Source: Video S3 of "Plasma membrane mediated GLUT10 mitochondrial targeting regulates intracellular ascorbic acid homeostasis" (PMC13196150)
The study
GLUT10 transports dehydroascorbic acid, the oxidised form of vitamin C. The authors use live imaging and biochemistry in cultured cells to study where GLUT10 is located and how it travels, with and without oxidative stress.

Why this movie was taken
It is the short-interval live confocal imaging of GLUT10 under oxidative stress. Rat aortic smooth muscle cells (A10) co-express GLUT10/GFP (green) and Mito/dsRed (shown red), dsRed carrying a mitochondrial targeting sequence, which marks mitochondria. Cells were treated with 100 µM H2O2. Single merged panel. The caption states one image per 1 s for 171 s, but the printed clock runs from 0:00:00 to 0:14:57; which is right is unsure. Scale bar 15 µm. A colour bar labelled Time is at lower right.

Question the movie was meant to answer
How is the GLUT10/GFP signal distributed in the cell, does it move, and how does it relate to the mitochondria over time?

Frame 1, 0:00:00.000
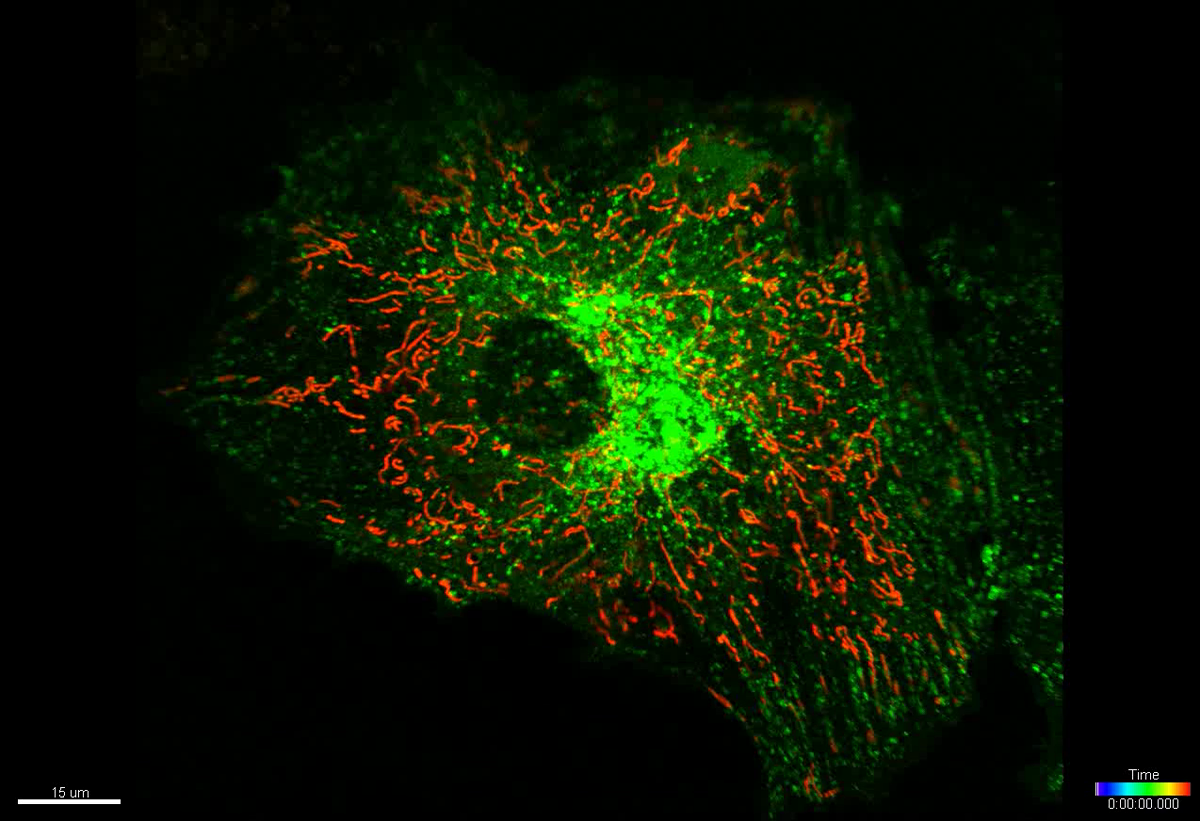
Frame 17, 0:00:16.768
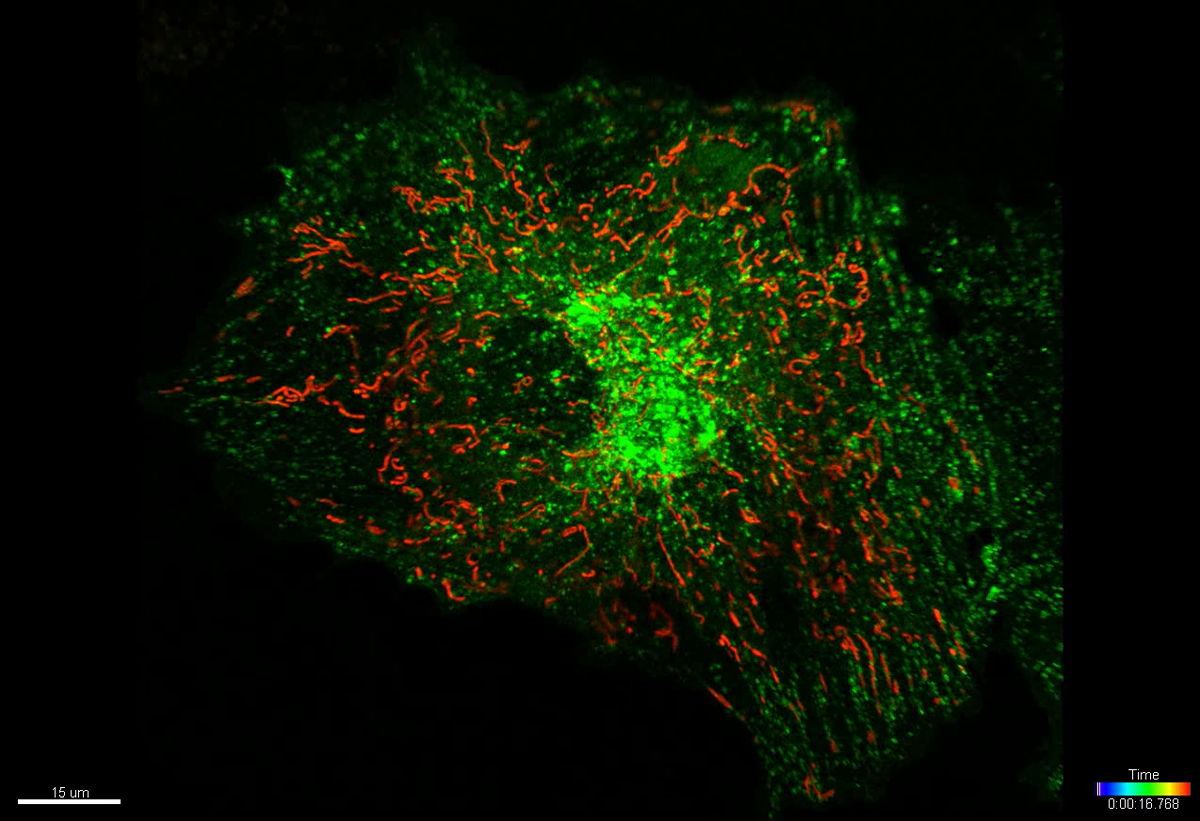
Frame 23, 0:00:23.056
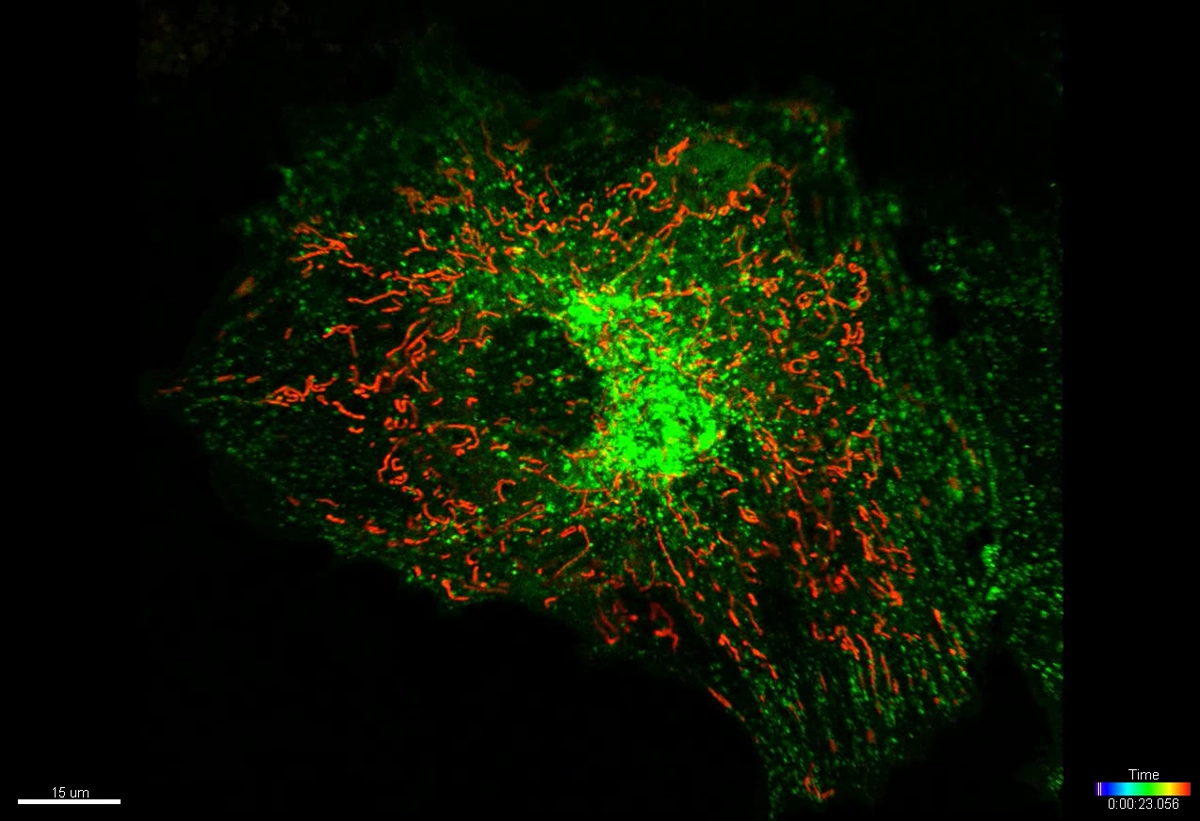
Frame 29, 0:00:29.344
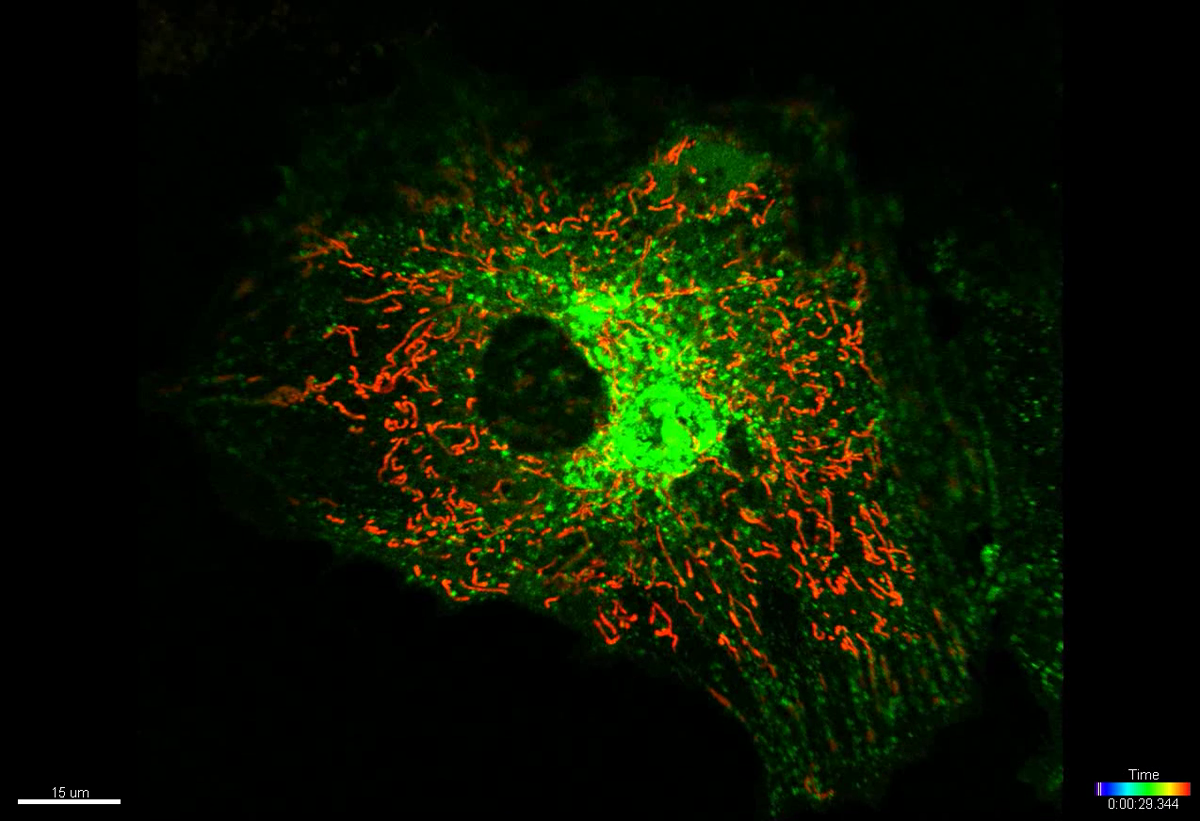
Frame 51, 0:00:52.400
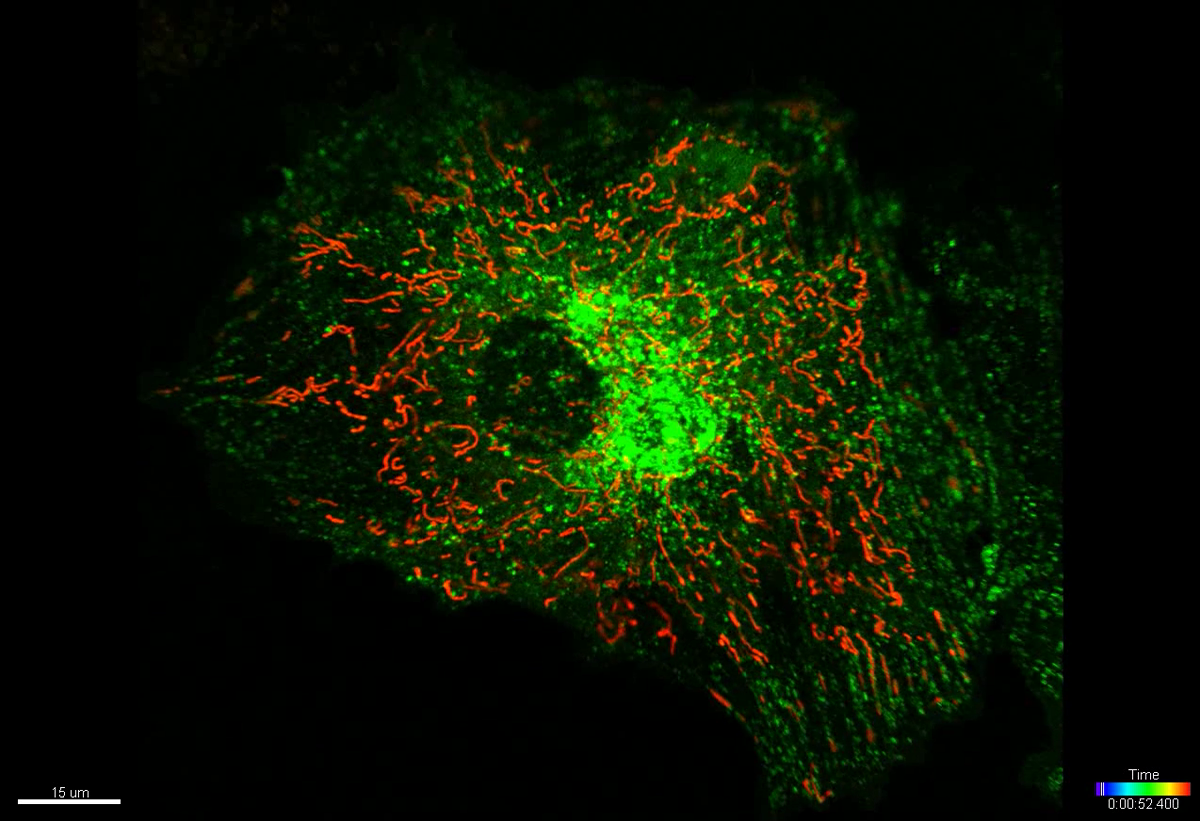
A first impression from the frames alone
Directed GLUT10 runs are mostly outward, with no visible loss from the central store. Seen (measured in the notes): straight runs exceed chance about sevenfold, and about four in five with a clear radial direction lead away from the cluster, yet the cluster persists. Established: kinesin and dynein usually drive two-way traffic, and a steady store needs return or resupply. Inference: return may be slower, diffusive, in dim or small carriers, or at another height. Alternatively, peroxide or ongoing synthesis of the overexpressed protein may drive net export too small to see. The asymmetry concerns how GLUT10 circulates and is not explained by the static distribution.

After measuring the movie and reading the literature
Most detectable transporter carriers travel outward
In one peroxide-treated cell, 24 of the 29 clearly radial runs of small GLUT10 carriers led away from the central store and 5 led towards it, but the traffic seen is too small to drain the store visibly, and fast return traffic would be missed at this frame rate.

What is missing first: this is one cell, there is no untreated fast movie, and fast carriers cannot be scored. Nothing here shows what drives the bias or that peroxide causes it.

GLUT10 is made in the ER, and in this A10 cell much of the GFP-tagged protein sits in a bright juxtanuclear mass. The first reader noticed that straight runs mostly lead away from it while it persists. The direction is real. Spots are so dense that loose linking gives chance: 6,542 real and 6,266 shuffled runs. With bright spots, at least six images and tight prediction, 43 runs remain against 1-3 after shuffling the frames: 24 outward, 5 inward, 14 oblique. Reversing time gives 5 and 25. A filter that needs no linking finds the same sign: about 70% of the radial excess at 0.35 um/s is outward, in 8 of 8 time blocks, 8 of 8 sectors and 7 of 7 radial shells, and down to 0.21 um/s. Mitochondria in the same frames show no outward bias, so drift, focus and spreading do not explain it. Settings that admit shorter or faster runs weaken the ratio to 41 against 22, and above 0.75 um/s it is level.

Why does the store not shrink? I infer that there is little puzzle. One carrier holds about 0.04% of the cluster signal. The net outward runs detected amount to about 0.8%; an assumed ten times as many would remove about 8% before resupply. The cluster share moves from about 0.24 to 0.233, with bleaching, focus dips and saturation limiting it to a few percent. Hidden return is allowed but not needed. Slow directed return is unlikely. Fast return is open: by the printed clock images are 2.1 s apart. That clock conflicts with the stated 1 s interval, so speeds are provisional and directions are not.

The source paper already states that linear trajectories depart from the perinuclear region towards the periphery and shows radial streaks. In the text, Figure 1 and Figure S3 it does not count inward runs, test chance or follow the store. Kinesin-driven outward transport, with dynein opposing, is established for Rab6 vesicles and outward transport for several secretory cargos; GLUT4 in muscle moves both ways. The best reading is ordinary secretory export of an overexpressed transporter. What is added is a controlled direction ratio for GLUT10 in one cell. Video S4 is a crop of it. Faster imaging before and after peroxide, with photoconversion and a synthesis block, would settle return.

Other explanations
Fast inward return missed by sampling (about 35%, can coexist): above about 0.7 um/s neither direction is separable from chance, and a 2 um/s carrier would jump about 4 um between images. For: dynein moves Rab6-positive membranes to minus ends. No direct evidence here.
Slow directed return (about 5%): against, the bias stays outward at 0.21-0.28 um/s.
Dim inward carriers (about 10%): against, ratio constant over three brightness thresholds; carriers below the lowest are not excluded.
Return as free molecules, through plasma membrane or ER, or at another height (about 35%, can coexist): untested in a single plane.
Peroxide-specific net export (about 15%): untested without an untreated fast control; no trend of the bias over 15 minutes.
Artefact from drift, scanning, cell spreading or detection loss near the cluster (under 5%): against, unbiased mitochondria, time reversal swaps the sign, bias persists far from the cluster.

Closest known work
Nearest: PMC13196150 (source, opened): states outward linear trajectories; what is left as new is the in/out count with a chance level and mitochondrial control, and the store budget.
PMC7710357 (opened by passages): Rab6 secretory vesicles carried from Golgi to periphery by KIF5B and KIF13B, dynein driving minus-end runs. Same plus-end transport; different cargo, no peroxide.
PMC6605799 (opened by passages): several post-Golgi cargos run along microtubules, RAB6/KIF5B-dependent; synchronised release, not a persistent store.
PMC10171867 (opened by passages): GLUT4-GFP in muscle moves in both directions at microtubule nucleation sites, photobleaching used to estimate outward transport. Closest other transporter; reports two-way traffic.
PMC3423385 (abstract only): GLUT4 vesicles and microtubules.
PMC5578206 (abstract only): GLUT10 placed in ER of human fibroblasts; no dynamics.

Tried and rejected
Loose linking (real = chance). Drift or cell expansion (mitochondria not outward; shifts under 1 px per 42 s). Scoring bias (time reversal swaps counts). Brightness or near-cluster detection loss (flat over thresholds and radii). Slow directed return. Fast return could not be tested (17/13 against 13-18/13-18). The matched filter has a coarse velocity grid, so its level result above 0.6 um/s is not used as evidence of balance. The correlation peak stays at 0.6 um for longer lags instead of moving out, so it supports a sign, not a speed. Not done: planted synthetic carriers to measure detection efficiency.

